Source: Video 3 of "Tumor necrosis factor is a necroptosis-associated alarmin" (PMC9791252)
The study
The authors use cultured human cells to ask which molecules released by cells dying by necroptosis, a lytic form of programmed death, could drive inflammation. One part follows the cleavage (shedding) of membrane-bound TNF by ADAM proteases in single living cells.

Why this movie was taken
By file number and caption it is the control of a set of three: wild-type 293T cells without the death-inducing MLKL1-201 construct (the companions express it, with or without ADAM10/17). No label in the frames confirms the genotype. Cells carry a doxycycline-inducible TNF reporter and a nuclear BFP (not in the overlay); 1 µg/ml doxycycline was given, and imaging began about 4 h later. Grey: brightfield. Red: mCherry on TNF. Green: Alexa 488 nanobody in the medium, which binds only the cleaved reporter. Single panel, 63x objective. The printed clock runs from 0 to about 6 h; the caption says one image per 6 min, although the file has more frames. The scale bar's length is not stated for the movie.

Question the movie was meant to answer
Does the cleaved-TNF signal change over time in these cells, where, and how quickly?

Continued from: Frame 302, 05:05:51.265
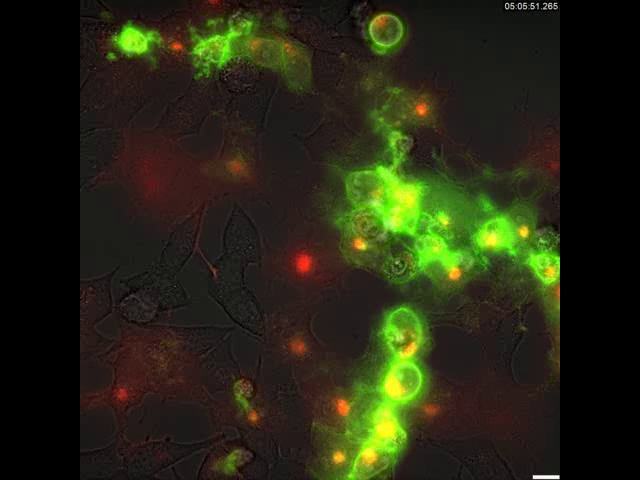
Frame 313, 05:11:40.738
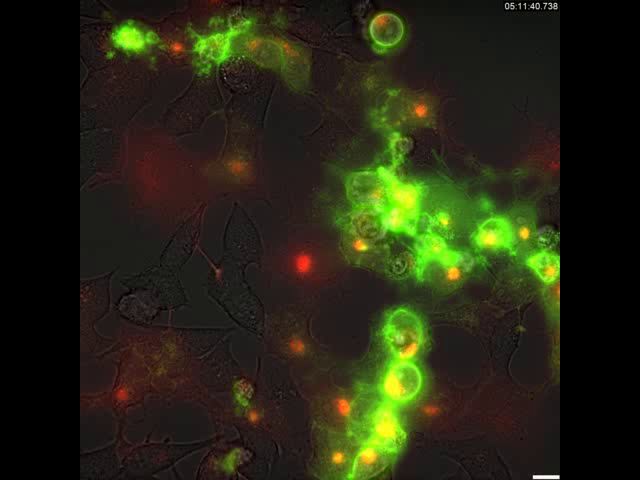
The culture changes little in this interval: TNF shed earlier stays marked on its cells, and no cell newly rounds or breaks up. The flat, mCherry-positive cell in the lower left keeps its speckled nanobody tint at 312 min, a little more distinct and still without rounding. Persistence makes slow, weak surface cleavage more likely than a passing fluctuation, but cells are also in slightly sharper focus, so part of the increase may be optical. A second flat cell, left of the lower cluster, begins to show a faint haze around its compact mCherry patch.

The two chain remnants and the collapsed cell of the lower cluster keep their nanobody and mCherry without regaining a smooth outline, so cut stubs outlast the cells that made them by at least 50 min.

The cell that collapsed below the bright mass gains no nanobody in the minutes after its death, which supports the view that it held little cut reporter. The lower rounded cell and the upper-edge cell remain smooth, and the cell with the brightest mCherry patch shows no clear surface signal.

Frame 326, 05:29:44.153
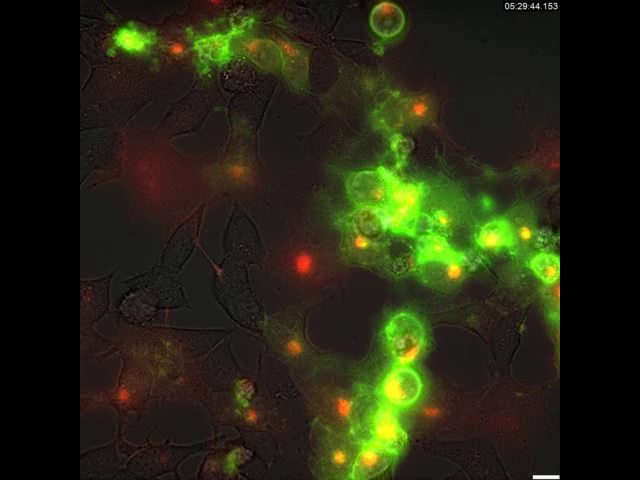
Low-level TNF shedding is still reaching flat, healthy-looking cells, well away from the dying ones. The spread cell left of the lower cluster, only faintly hazed at 312 min, gains a clear nanobody haze across its body by 324 to 330 min. The flat cell higher in the left half also shows a wider haze around its patch. Both stay spread, so slow surface cleavage as reporter arrives from the Golgi fits better than leakage. The lower-left cell's speckled tint also strengthens gradually, supporting weak cleavage there. Sharper focus at 330 min may account for part of these gains, but the trend spans several time points.

The upper-edge cell, round for nearly three hours, shifts outward by 324 min and pulls away from a small nanobody-positive remnant by 330 min. Its rim stays intact, suggesting weakened adhesion, not rupture.

The chain remnants stay granular and labelled. The lower rounded cell keeps its smooth outline, and the cell with the brightest mCherry patch shows at most a faint haze on the side facing the bright mass, which may be stray light.

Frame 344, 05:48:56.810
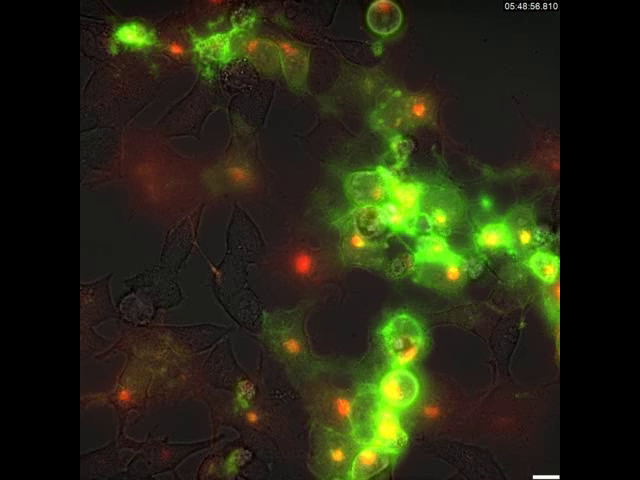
TNF shedding continues as a slow gain in flat cells, with no cell newly rounding or breaking up. The spread cell left of the lower cluster shows the clearest gain: its nanobody haze persists and by 349 min reaches its upper margin as fine, speckled edge signal. The compact mCherry patch is retained and the cell stays spread. Labelling at the margin fits cut stubs in the surface membrane better than leakage into the cell. Sharper focus contributes to the detail, but the signal has risen steadily since about 310 min.

The lower-left cell's tint also looks broader and keeps strengthening, though without a distinct edge, so weak cleavage there is likely. The flat cell higher in the left half is little changed.

Cells that cut TNF earlier remain labelled, whether collapsed, like the chain cells, or still smooth, like the lower rounded cell and the upper-edge cell. A strong cleaved-TNF signal can thus coexist with an unruptured outline for hours: the upper-edge cell has been round for more than three. The cell with the brightest mCherry patch still lacks a clear surface signal after nearly six hours, so abundant reporter alone does not ensure shedding.

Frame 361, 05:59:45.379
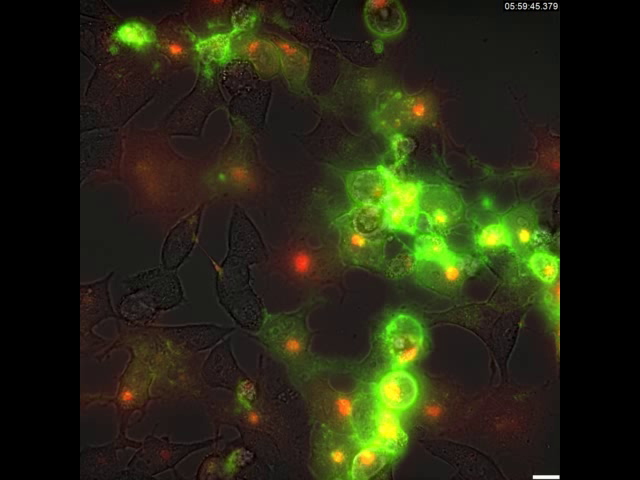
At six hours a labelled cell collapses after a very long delay, while TNF cutting in flat cells remains slow. The upper-edge cell, smooth and refractile at 354 min, has lost its bright edge and dark halo by 360 min; it is dimmer, slightly larger and shows internal structure inside a labelled outline. The earlier collapses began with the same abrupt change, so rupture is likely, about 200 min after it rounded. Only one time point shows it, so a focus change is not excluded.

The lower-left cell carries fine nanobody streaks and speckles over its flat body. Having grown for about an hour without rounding, they make weak surface cleavage likely. The large, diffusely mCherry-positive cell in the left half gains its first faint nanobody haze. The flat cell beside it shows a new compact nanobody spot near its mCherry patch, absent at 354 min; this could be internalised cut reporter with bound nanobody or a settled fragment.

The lower rounded cell stays smooth, and the chain remnants persist. The cell with the brightest mCherry patch never became clearly positive. Shedding therefore starts cell by cell over hours, often before rounding, and tracks poorly with total reporter.

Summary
These cells make a doxycycline-induced TNF reporter, which probably passes through the Golgi to the surface, where a protease cuts it; in 293T cells this reporter depends mainly on ADAM17, with some ADAM10 (PMC7939438). Nanobody on a cell marks cut stubs left in the membrane. At time zero, about 4 h after induction, two adjacent cells were clearly positive. Neighbours then switched on one by one, each typically within 10 to 30 min: one cell by 36 to 48 min, a touching group from about 60 to 120 min, and upper-left and lower cells until about 180 min. From about 180 min new gains were mostly faint, slow hazes on flat cells. Many labelled cells rounded and then abruptly collapsed into granular, still labelled remnants: several by 96 to 150 min, two at 222, then at 240, 252, 258 and probably 360 min. The delay from rounding ranged from minutes to over three hours; the lower rounded cell was still smooth at the end, and no rounded labelled cell was clearly seen to respread. One mCherry-bearing rounded cell divided instead (66 min). Many cells never became clearly positive, including the one with the brightest mCherry patch.

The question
Yes: the cleaved-TNF signal rises strongly, but cell by cell. The labelled share of the field grows from about 2% to 20% by 3 h and 28% by 6 h, with glare inflating the figures. It lies mainly on cell surfaces, seen as rims on rounded cells and lines at contacts. Strong cells switch on within minutes; weak ones take an hour or more. Whether this is the wild-type control is doubtful. One companion movie has many deaths and no nanobody-positive cell, as expected without ADAM10/17; the other has few deaths and weak shedding only from about 3.5 h, as expected of a wild-type control. This movie has the earliest, fastest shedding and repeated collapses, so it is probably the MLKL1-201 line, with file order not following the caption. Only the authors' records can settle this. Released TNF is not seen.

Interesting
1. Flat cells often gained cleaved TNF before rounding and collapsing. MLKL activation triggers ADAM shedding in other cells (PMC9881343), and necroptotic cells expose phosphatidylserine before rupture (PMC5501695), so early necroptosis could drive it; apoptosis or reporter stress could too. The order is clear; cause is not, since one barely labelled cell also collapsed (288 to 300 min). Test: add permeability, caspase and phosphatidylserine reporters, with MLKL-negative cells and ADAM inhibitors.

2. Strongly positive cells clustered, and contraction moved along one chain whose last two cells collapsed within about 6 min of each other. Contact, signals from dying cells or shared ancestry could explain this. Clustering is clear; spread between cells is a guess. Test: mix sender and reporter cells, track lineages and compare sparse cultures.

3. mCherry shifted from mostly diffuse to compact patches in many cells, yet the brightest patch stayed without clear surface cleavage. Reporter may be held in the Golgi, or stable mCherry may collect in lysosomes. The shift is fairly clear, its site unknown, and focus contributes. Test: Golgi and lysosome markers, plus surface TNF staining.

